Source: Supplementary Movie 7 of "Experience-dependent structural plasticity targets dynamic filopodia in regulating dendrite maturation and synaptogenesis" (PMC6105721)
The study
The authors film dendrites of ventral lateral neurons (LNvs), which receive input from the larval photoreceptors, and test how age, light experience and genes affect branch movement, synapse number and dendrite size.

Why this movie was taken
It is one of three light conditions compared at 120 h after egg laying (late third instar). This larva was raised in constant light (label LL); companion movies show 12 h light:12 h dark and constant darkness. One LNv, labelled with the membrane marker CD8:GFP (shown in red), was imaged by two-photon microscopy in a living brain explant. Single panel, maximum intensity projections. White spots mark branch tips tracked in 3D; their tracks are coloured by time (colour bar). Ten frames, 1 min apart, are played twice; the printed clock (0:00:00 to 0:00:09) appears to advance one unit per frame, so each unit is 1 min. Scale bar 5 µm.

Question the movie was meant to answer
Over about 10 min, what do the dendritic branch tips of this neuron do (extend, retract, appear, disappear or stay in place), and how many of them do so?

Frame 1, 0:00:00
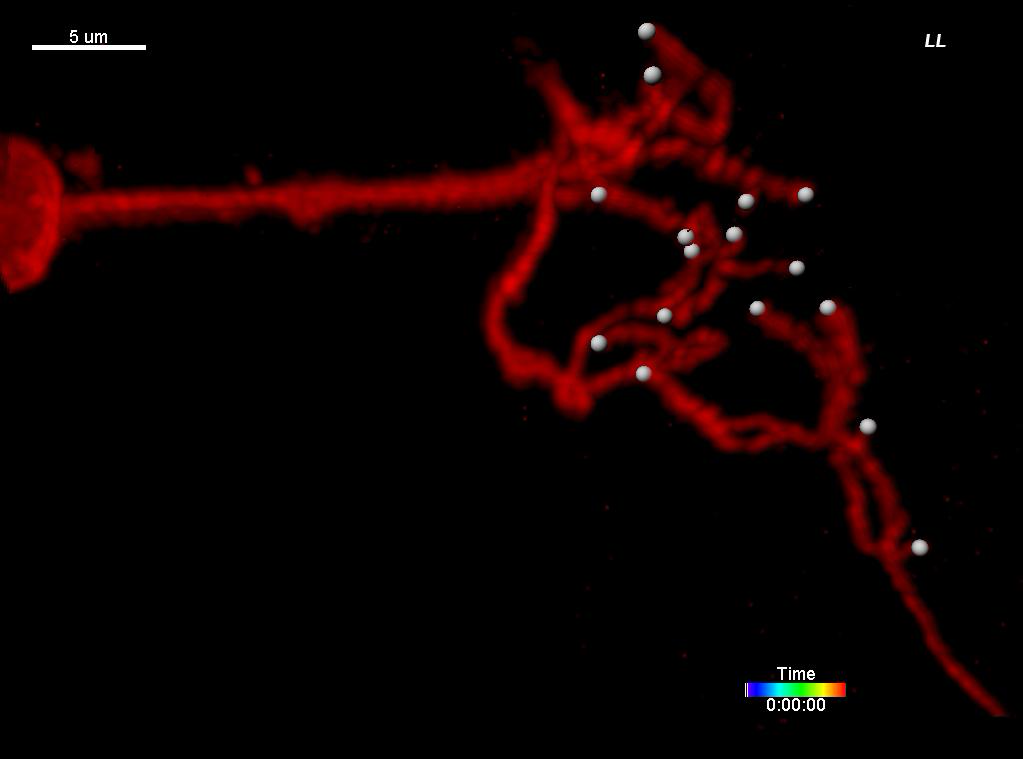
This is a single ventral lateral neuron, a larval clock neuron that takes input from the photoreceptors of Bolwig's organ. The cell body, cut off at one edge, sends out a smooth, nearly unbranched neurite for about 20 µm, which then breaks into a compact dendritic arbor roughly 15–20 µm across and over 20 µm long. A single thin process leaves the far side of the arbor and is probably the axon, which in these neurons runs on to the superior lateral protocerebrum (PMC5577918). CD8:GFP marks membrane, so it outlines the cell but shows neither synapses nor cytoskeleton.

From other work, dendrites find and keep partners by pushing out actin-rich terminal branches. Those that form contacts tend to be stabilised and the rest withdrawn, and this exploration generally falls as a circuit matures. At late third instar, after rearing in constant light, the question is how much of it remains.

The arbor is already elaborate: thick curved branches carry finer twigs, with 16 marked tips. Several tips seem to lie on other branches, probably because depth is flattened in projection, so apparent crossings need not be contacts. A couple sit beside barely visible membrane and may be short or very thin twigs. One frame cannot tell growing, shrinking and stable tips apart; this is the baseline.

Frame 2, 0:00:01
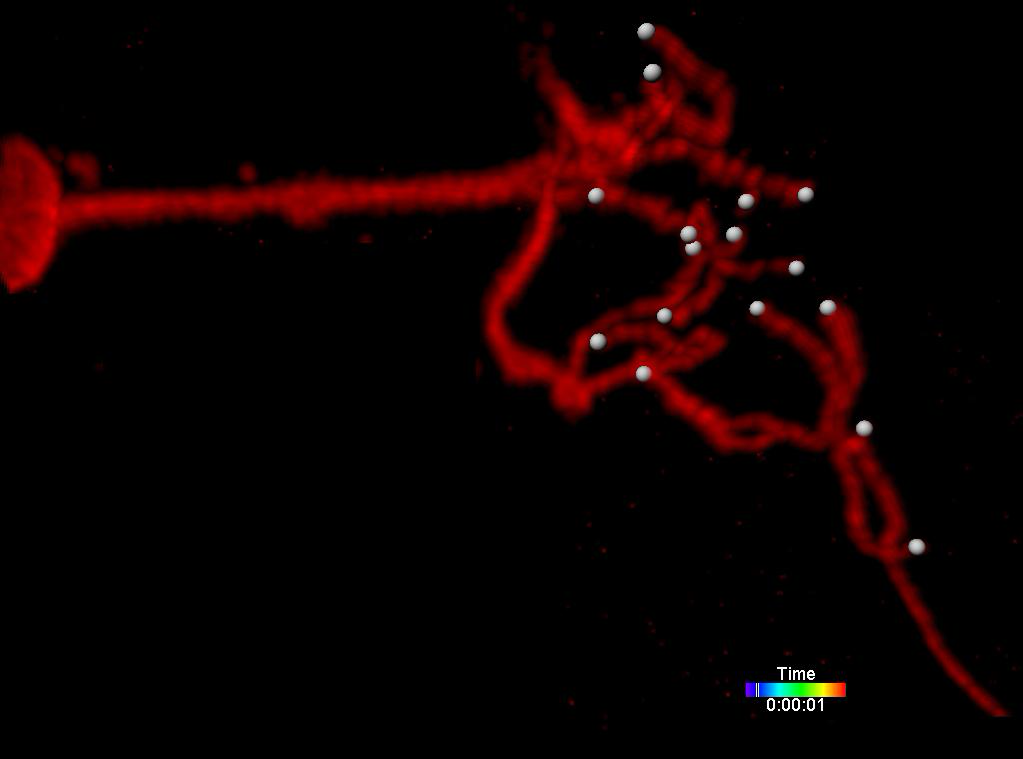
Over this first minute the dendrite essentially holds still. All 16 marked tips are still present, none has appeared, and most have not measurably moved. The largest shifts, at the short tip beside the junction where the arbor narrows toward the probable axon and at the pair of tips in the middle of the arbor, are about 0.1–0.2 µm. That is below what two-photon imaging resolves, so I would not call them retraction or growth. The main branches, the neurite and the thin far process keep their shape.

In other neurons, exploratory actin-based protrusions can cover a micron or more in a minute, so fast, large extension by a marked tip would have shown here. Its absence fits terminals held in place, perhaps by synaptic contacts or a stable cytoskeleton, neither of which is labelled. A one-minute pause also fits tips that move intermittently, and movement in depth would be hidden in projection.

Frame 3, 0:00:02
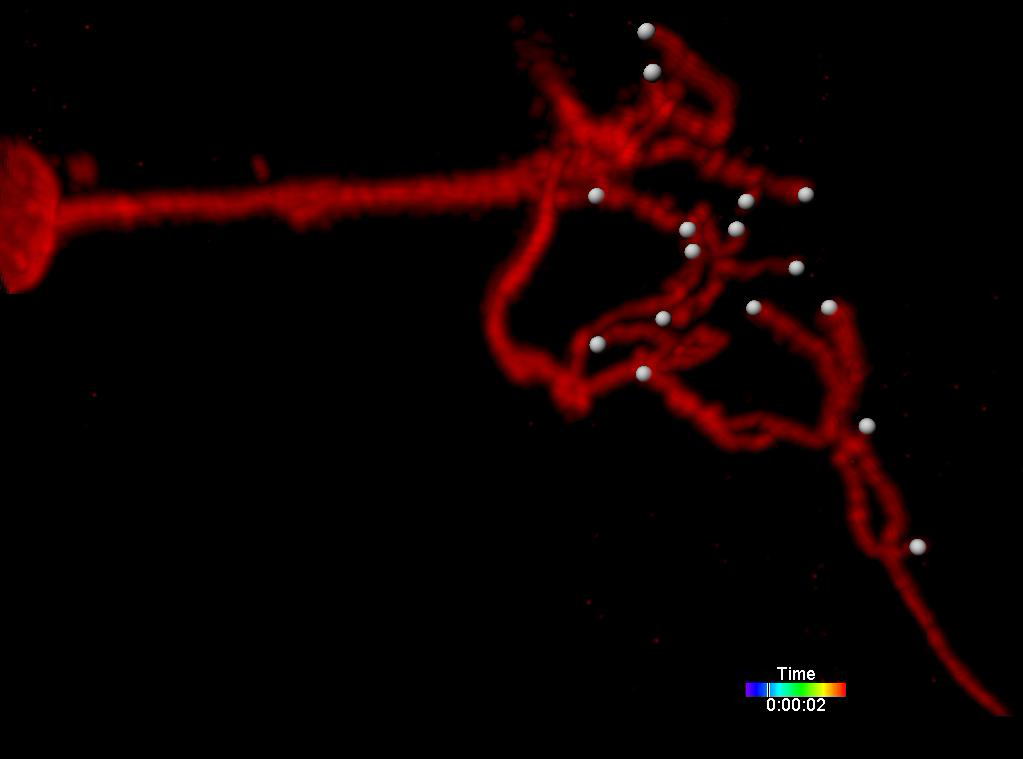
The dendrite stays quiet through the second minute. All 16 marked terminals persist, none has appeared, and the branch framework keeps its shape. The clearest shift is in the middle of the arbor, where two neighbouring tips each move under 0.2 µm in opposite directions, so their spacing widens by about 0.3 µm, while a third nearby shifts by about 0.25 µm. The others move less or not at all. These displacements are still near the resolution limit, so they could be small length adjustments or bending of flexible twigs, or just placement error. If the pair keeps separating, real movement becomes more likely.

Two minutes without a large excursion makes a simple pause shared by all the tips somewhat less likely and fits mostly anchored terminals, though the cause of anchoring remains a guess.

Beside the neurite, a small isolated membrane profile changes from round to elongated. With no visible connection to the neuron, it cannot be called a new protrusion. The mottling in the soma probably reflects noise or slightly different optical sampling.

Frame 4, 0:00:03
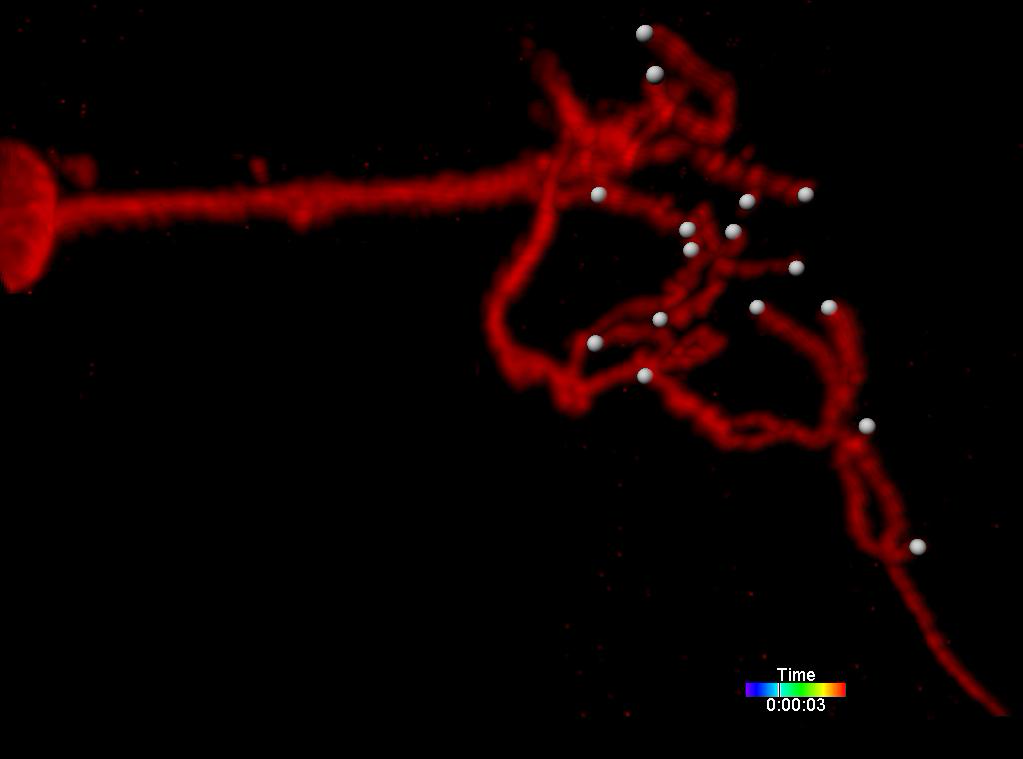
The arbor is still holding its shape after three minutes: all 16 marked terminals persist, none has been added, and every displacement is about 0.15 µm or less. The tip on the short twig curling from the central branches and the inner terminal facing the outer rim shift the most, but neither moves far enough to count as retraction or growth.

The neighbouring pair in the middle of the arbor does not keep separating and sits slightly closer again. That weakens the case for real movement and favours twig flexing or placement error. Small shifts that do not build up suggest terminals held in place, although slow growth could still emerge over the remaining minutes.

The possible exception is an unmarked, dim process rising from the arbor's entrance, whose faint end appears about 1 µm shorter. It may be withdrawing, but its signal is grainy near the detection limit and it is not among the tracked tips, so fading or a change in focus is equally likely.

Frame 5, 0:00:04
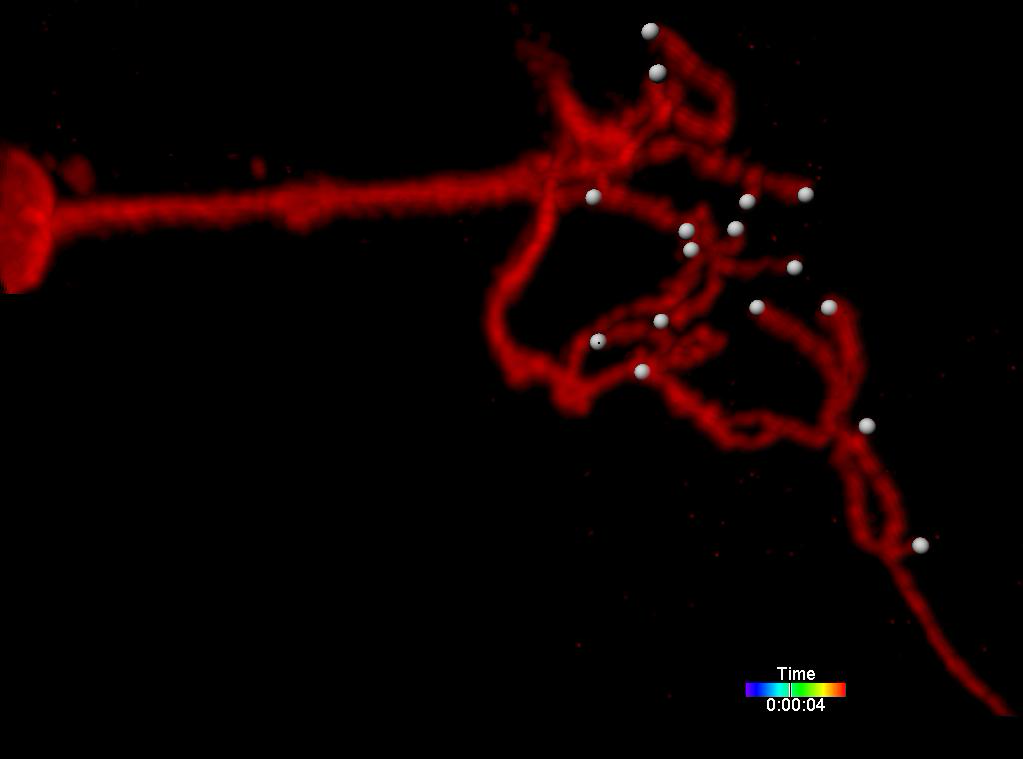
The dendrite remains in place through the fourth minute: all 16 marked terminals persist, none has been added, and most are nearly unmoved. The uppermost tip and the tip just below the arbor's entrance shift most, each by about 0.25 µm. The uppermost tip moves mainly along its branch toward the base. Both could be small length adjustments, but each is still within the range of twig flexing or placement error.

The dim, unmarked process at the arbor's entrance again shows grainy signal out to and beyond its earlier end, so the shortening I raised as possible withdrawal was more likely fading or a change in focus.

The soma and the nearby neurite shift together by roughly 0.25 µm, while the branches near the entrance hold still and the outer arbor and probable axon move about 0.1 µm the other way. That pattern suggests the explant settling, or turning and stretching very slightly, rather than cell movement. A small swelling along the neurite looks broader, perhaps membrane cargo or just different optical sampling. With no shift building up over four minutes among the tips, mostly anchored terminals remain the best reading.

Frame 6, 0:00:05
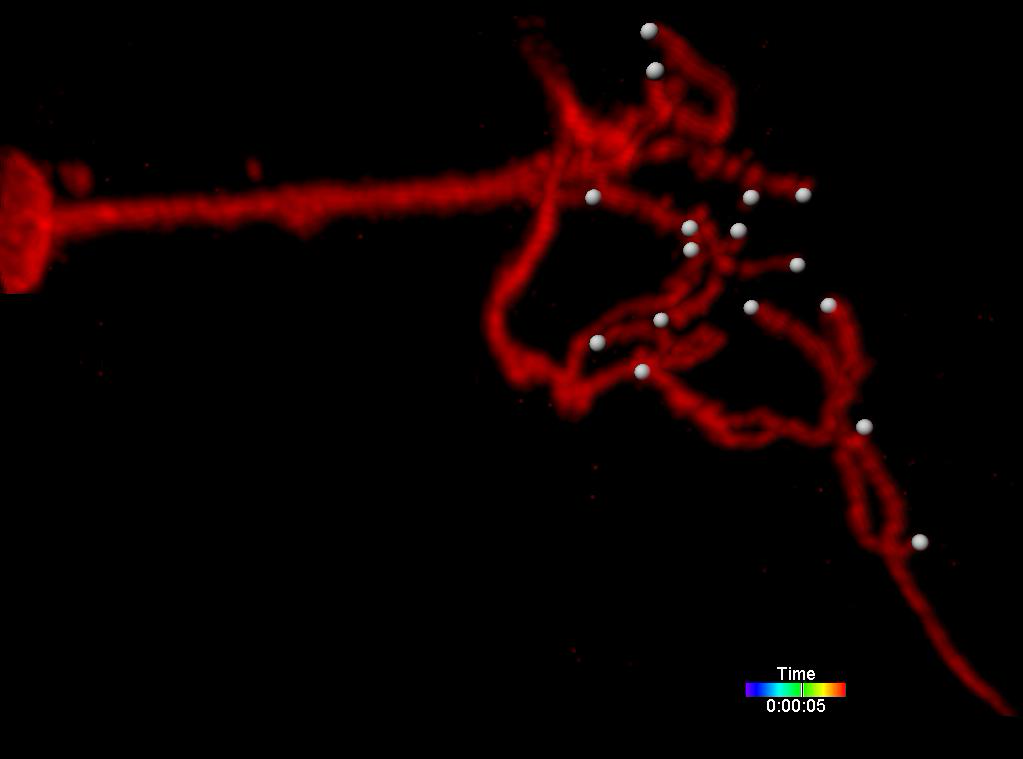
The dendrite passes the halfway point with its terminals still in place: all 16 marked tips persist, none has been added, and the branches keep their layout. The largest shift is at the inner terminal facing the outer rim, whose tip sits about 0.2 µm farther out along its own branch axis. That direction is what slow extension would give, probably by a little actin assembly at the end, but a single step this small could equally be flexing or placement error.

The tip on the short side twig of the upper outer branch moves a similar distance toward its parent, yet membrane remains visible beyond the marker, so retraction is not supported. The middle pair sits slightly farther apart again, a back-and-forth that fits jitter around fixed positions.

The neurite swelling looks narrower again, consistent with the sampling explanation. Five minutes without sustained travel makes a brief shared pause less likely, and mostly stable terminals more so.

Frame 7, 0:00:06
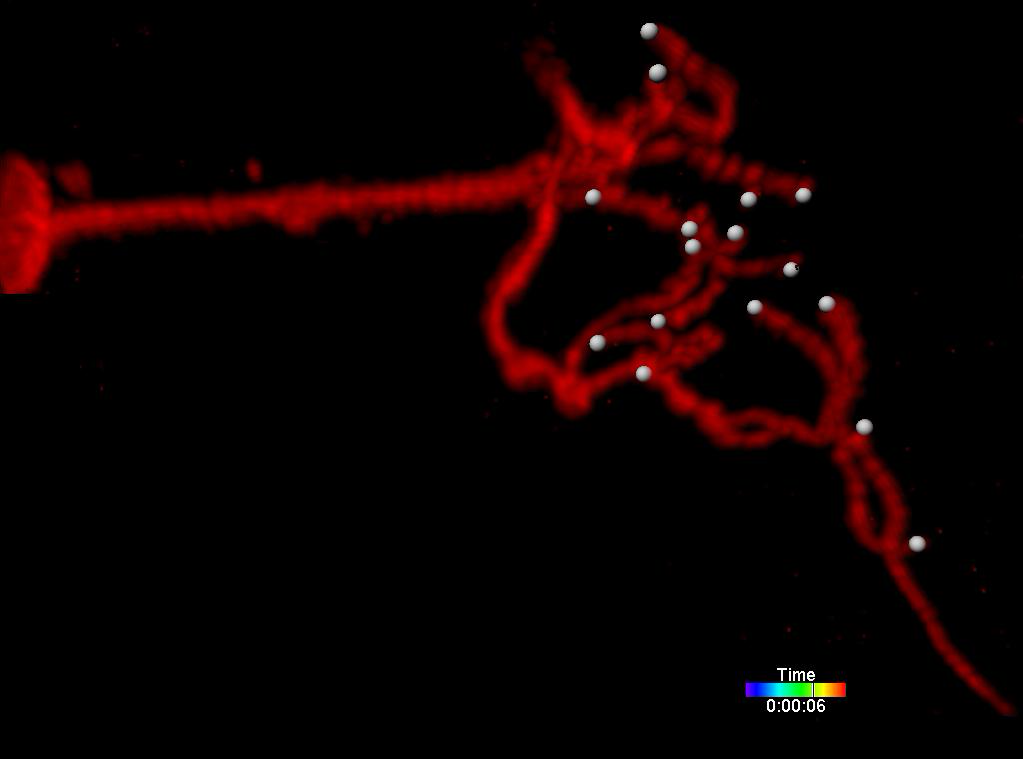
The dendrite remains in place through the sixth minute, with all 16 marked terminals present and none added. The largest shift so far is at the slender side twig in the gap between the middle of the arbor and the outer rim, whose marker moves about 0.35 µm: roughly 0.3 µm back toward its base and the rest sideways. Labelled membrane still reaches past the marker, and the twig's end looks slightly tilted, so bending or placement error explains this better than withdrawal.

The inner terminal facing the outer rim, which had seemed to advance in the last minute, gives back over half of that step. This weakens the case for slow actin-driven extension. The middle pair also closes slightly again.

The dim end of the unmarked process at the arbor's entrance appears about 1 µm shorter once more, but it has faded and returned before, so I would not call it retraction. Shifts that reverse rather than add up favour terminals that are anchored but flexible, probably by contacts or cytoskeleton not labelled here.

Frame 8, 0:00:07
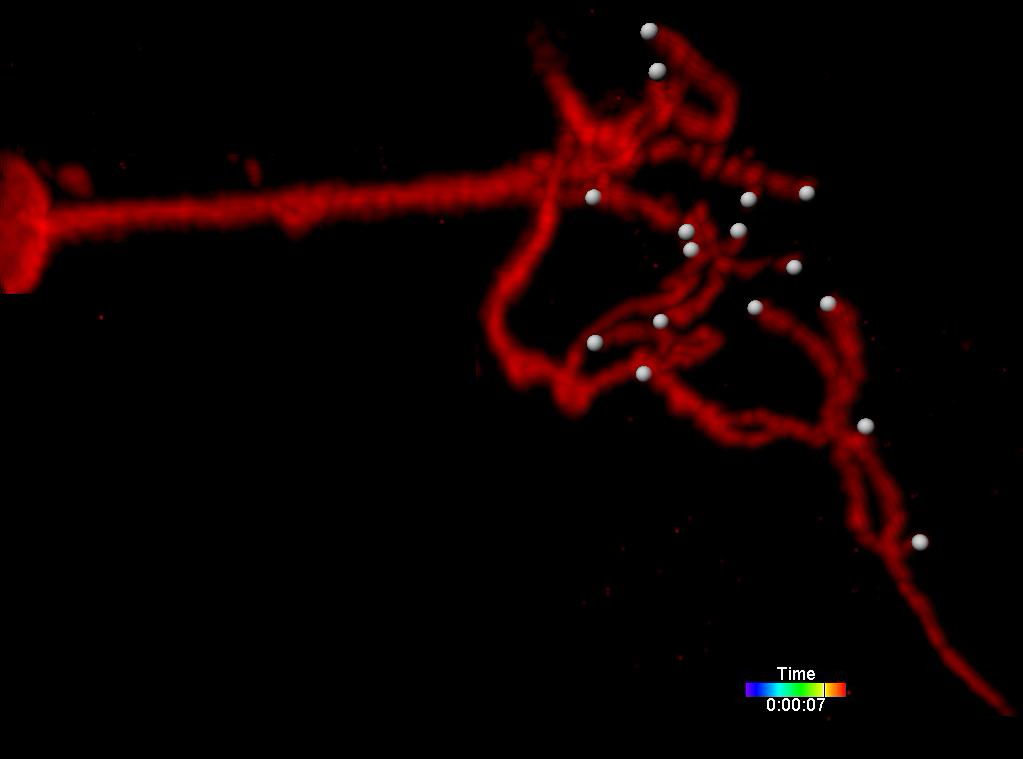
The dendrite keeps all 16 marked terminals through the seventh minute, with none added, and its tips still jitter rather than travel. The slender side twig in the gap before the outer rim is the most informative: its tip moves about 0.2 µm outward, undoing about half of the previous minute's inward step, which favours flexing or placement error over withdrawal. Its shaft now looks faint and nearly broken partway along, while membrane persists at the tip. The shaft was almost as faint at 0:00:01 and was continuous afterwards, so a very thin neck has probably dropped below detection again; nothing here shows it severed or pruned.

The middle pair shifts together by under 0.2 µm and keeps its spacing, as expected if their shared support bends slightly. The end of the long upper branch sits about 0.2 µm farther out, too little to call growth.

The dim process at the arbor's entrance reaches outward again, so its apparent shortening has now reversed twice, strengthening the case for fading or focus.

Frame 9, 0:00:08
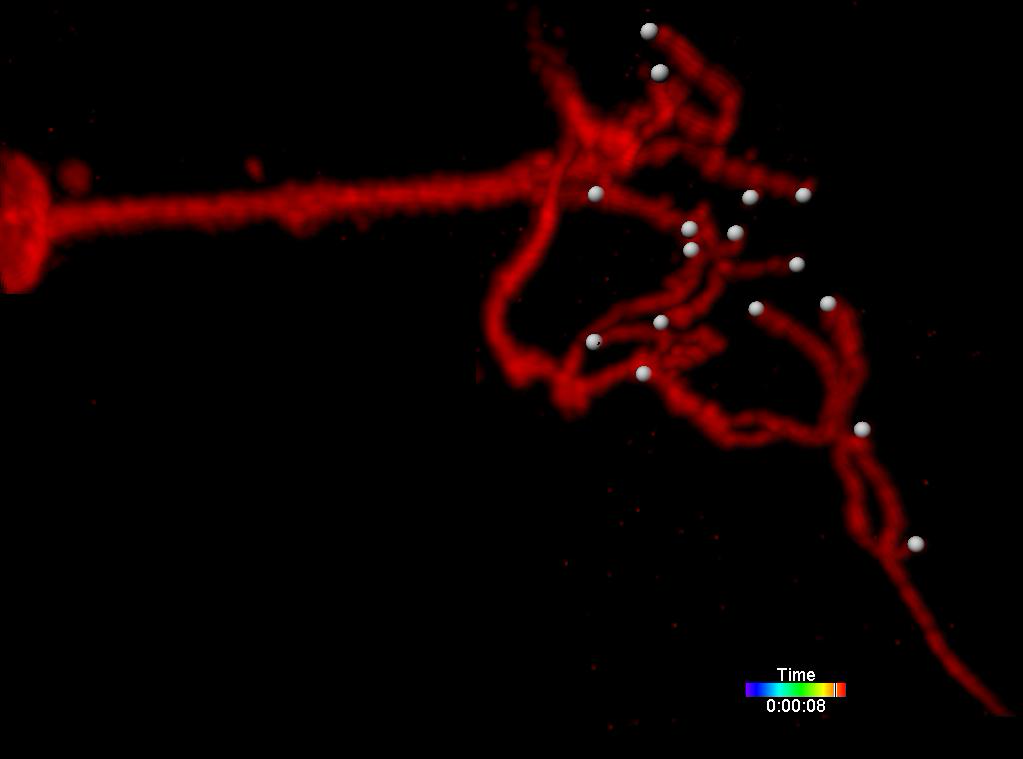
The slender side twig before the outer rim is intact: its shaft, which looked nearly broken a minute ago, is continuous again out to the tip. A thin neck slipping below detection therefore explains that gap better than severing or pruning. Its tip has moved outward by only a further 0.15 µm or so.

The dendrite otherwise stays in place, with all 16 marked terminals present and none added. The end of the long upper branch gives back the roughly 0.2 µm it seemed to gain, so that was not sustained growth. The two tips nearest the probable axon shift about 0.2 µm in nearly the same direction, and the far end of that process appears to shift similarly. Slight local tissue movement or placement error is more likely than two simultaneous retractions.

After eight minutes, shifts still reverse rather than accumulate. The terminals are probably anchored, but whether synapses, cytoskeleton or both hold them cannot be told from a membrane label.

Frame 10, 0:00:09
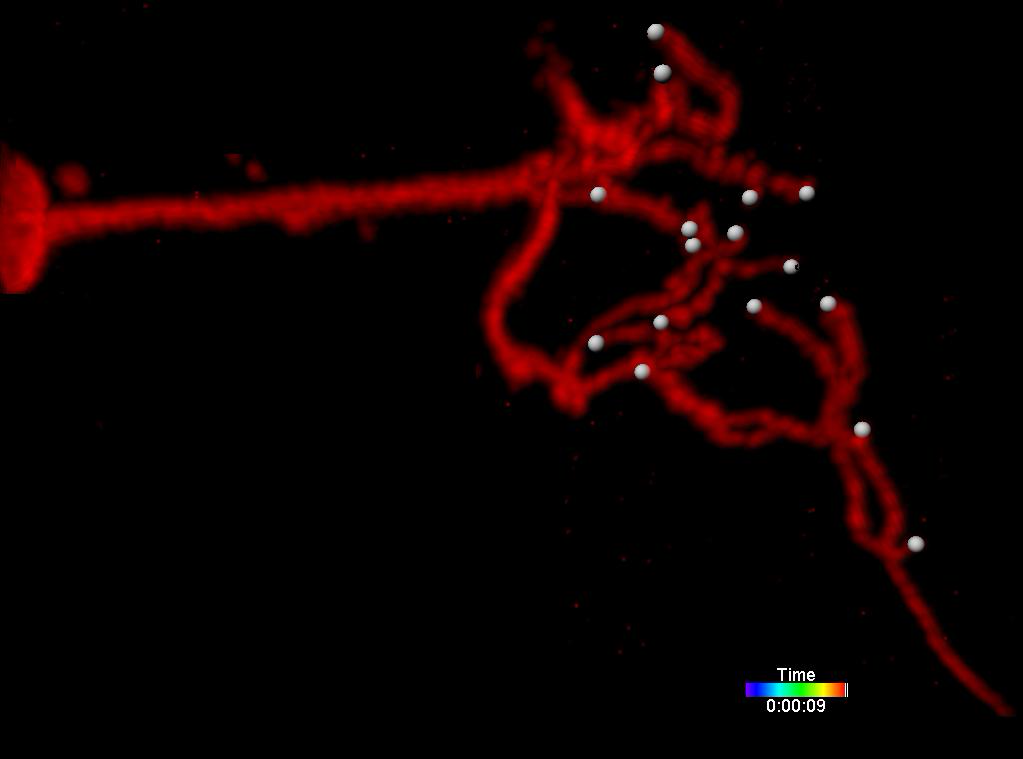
The dendrite ends the sequence much as it began: all 16 marked terminals persist, none has been added, and none shows convincing extension or retraction. In this last minute the slender side twig's marker slips about 0.3 µm back toward its base, but faint membrane still reaches past it, so the outward drift of the previous two minutes was probably not growth. The uppermost tip shifts a similar distance toward its base, and the middle pair closes by under 0.2 µm. The long upper branch keeps the beaded look it has had since the start, now with a dim gap before its tip. Because the side twig's gap refilled within a minute, weak signal is likelier than fragmentation.

Over nine minutes, then, these terminals flex around nearly fixed positions. A few small shifts do add up: the two uppermost tips and one central tip end about 0.4 µm from where they began, though the branches under the upper two have themselves moved about 0.2 µm the same way. In other neurons, stability like this accompanies synaptic contact and reduced actin-driven exploration, which is a plausible cause here but an unlabelled one. Slower remodelling could escape so short a recording, and one neuron cannot separate the effect of constant light from that of age; that needs the companion conditions.

